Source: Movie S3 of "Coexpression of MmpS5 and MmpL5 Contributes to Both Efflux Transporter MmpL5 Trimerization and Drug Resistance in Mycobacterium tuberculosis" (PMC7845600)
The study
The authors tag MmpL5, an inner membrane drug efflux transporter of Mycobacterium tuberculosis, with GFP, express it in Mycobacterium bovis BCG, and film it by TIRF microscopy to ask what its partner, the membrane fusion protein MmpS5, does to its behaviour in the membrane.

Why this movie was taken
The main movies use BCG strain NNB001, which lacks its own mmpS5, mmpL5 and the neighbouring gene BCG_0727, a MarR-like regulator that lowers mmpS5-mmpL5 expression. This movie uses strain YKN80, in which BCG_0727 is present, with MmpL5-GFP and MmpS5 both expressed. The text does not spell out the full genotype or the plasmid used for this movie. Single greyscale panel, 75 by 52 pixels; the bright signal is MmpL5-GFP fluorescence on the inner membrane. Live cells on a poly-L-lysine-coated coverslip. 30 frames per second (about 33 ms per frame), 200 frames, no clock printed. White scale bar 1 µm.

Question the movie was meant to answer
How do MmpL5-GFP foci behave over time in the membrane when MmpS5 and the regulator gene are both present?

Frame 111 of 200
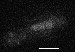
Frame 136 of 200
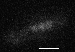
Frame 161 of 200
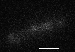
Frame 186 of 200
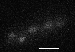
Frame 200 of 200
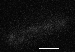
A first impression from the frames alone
A diffraction-sized MmpL5 focus switches on late and becomes the brightest object in a mostly bleached cell. Seen: the site is dark at 165. By 171 it holds a compact focus about 0.25-0.3 µm wide, brighter than anything else in the cell after most of the signal has faded. It stays fixed at 177, 182, 186 and 194 and is almost gone at 200. Early in the movie the patch here was broader (about 0.4-0.5 µm). Inference: independent blinking of many GFPs is unlikely to turn on together after heavy bleaching. Either one or very few emitters are blinking all-or-none, or a small unbleached MmpL5 assembly came from membrane outside the TIRF field and was captured at a site used earlier. The second case would mean a docking site that outlasts its occupants. The notes give the event, but the brightness relative to the bleached cell and the narrower width add to its interest.

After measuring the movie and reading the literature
Late bright spot is probably a blinking tag
A spot that lights up late in one mostly bleached mycobacterial cell is real, but it flickers and had already flashed at the same place dozens of frames earlier, which fits one or a few blinking fluorescent tags better than a newly captured pump complex, although the movie cannot prove the cause.

What decides the cause could not be tested: these files contain no non-blinking tag and no fixed cells. What can be said rests on one late event in one cell.

The event is real. The spot is absent through frame 168, partly bright at 169 and full at 170-171. It is diffraction sized, 0.20 µm, and the brightest peak over frames 170-198. Nearby membrane does not brighten, which speaks against focus or lamp changes. Its slow movement matches the cell's, though only over about half a pixel.

The full frame record changes the meaning. The spot is not steady: it flickers, falls to nothing in 1 of 29 frames (193) and returns at 194. Nor is this its first appearance. There are nine earlier flash frames at this place between 81 and 119; three of nine (82, 108, 110) reach the late brightness and six are near half of it. After allowing for drift, those three lie within about 40 nm of the late spot. The strongest bursts of frames 95-168 concentrate here (5 of 6 at the highest useful threshold), but weak ones do not (11 of 60). A second place in the same cell also switched on and off in the first 26 frames.

I read this as one or a few EGFP tags on a stationary MmpL5 entering a dark state and recovering, about 78%. It stands out because its neighbours had bleached. That is the first of the reader's alternatives. Evidence against a simple single blinker is the half-height flashes, the broad on-level, and a stationary spot in Movie S2 that never blinked off in 80 frames. Capture at a re-used docking site (about 9%) would need repeated one-frame visits; it is not excluded, because 49 dark frames separate the last flash from the late focus. An impurity is about as likely, since Movie S2 has spots outside the cell.

The paper uses Movie S3 only to report restricted diffusion; no figure plots this event. The tag is EGFP. Its analysis starts from first-frame foci and smooths over ten frames. Blinking of related proteins is established: eYFP in TIRF and mNeon in step counting; dark states of green proteins are a stated concern. Nothing new in biology is left. That blinking might affect the subunit counts is an untested inference.

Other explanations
1) Capture of an unbleached MmpL5 assembly at a re-used site, about 9%. For: fixed place, used earlier, 49 dark frames between; half-height flashes could be different occupants. Against: 1-frame returns, the 193-194 gap, no approach seen (mobile molecules could be too fast or dim to see).
2) Fluorescent impurity or autofluorescent molecule, about 9%. For: S2 has off-cell flashing and steady spots. Against: lies inside the old MmpL5-GFP patch and appears to drift with the cell, by only 0.4-0.7 px.
3) Depth change in the TIRF field, about 3%. Against: flanks flat, no correlation.
4) Codec, splice or lamp artefact, about 1%. Against: no duplicates, PSF shape, local.

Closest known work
Nearest opened: PMC4571581 (passages), single eYFP blinking in TIRF at 30 ms resolution, millisecond to second scale, with reversible dark states. Same behaviour; differs in eYFP on DNA origami rather than EGFP in a cell.
PMC9485244 (passages): mNeon blinking in step counting of a bacterial membrane complex, in vesicles.
PMC10399874 (passages): blinking and long-lived dark states as a concern for green fluorescent proteins; compares mEGFP and others by ensemble methods.
PMC4768149 (passages): AcrB-GFP stationary trimers by TIRF; no blinking passage returned.
PMC12346298 (passages): MmpL5 structures; no live-cell turn-on in passages read.
PMC7536177 (not opened, abstract): blinking biases cluster counts.
Left as new: only that such blinking is visible in this MmpL5-GFP movie; no new biology. I opened no paper showing it for EGFP single molecules specifically.

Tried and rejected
My first claim that the earlier flashes matched the late level was too wide: 3 of 9 flash frames do. My first claim that 192-193 was fully dark was wrong: 192 still has 21, only 193 is dark. Counting emitters by mixture fit failed (one broad level). Calibration by other steps failed (48-115, some with sigma up to 3.2 px). Fixed-position amplitudes before about frame 45 are biased negative by neighbouring signal and were not used. A flash at 54 and 56 lay 2 px away and was not counted. Left and right parts of the cell drift differently (0.4 vs 1.6 px for frames 100-122), limiting same-place claims to about 40 nm.

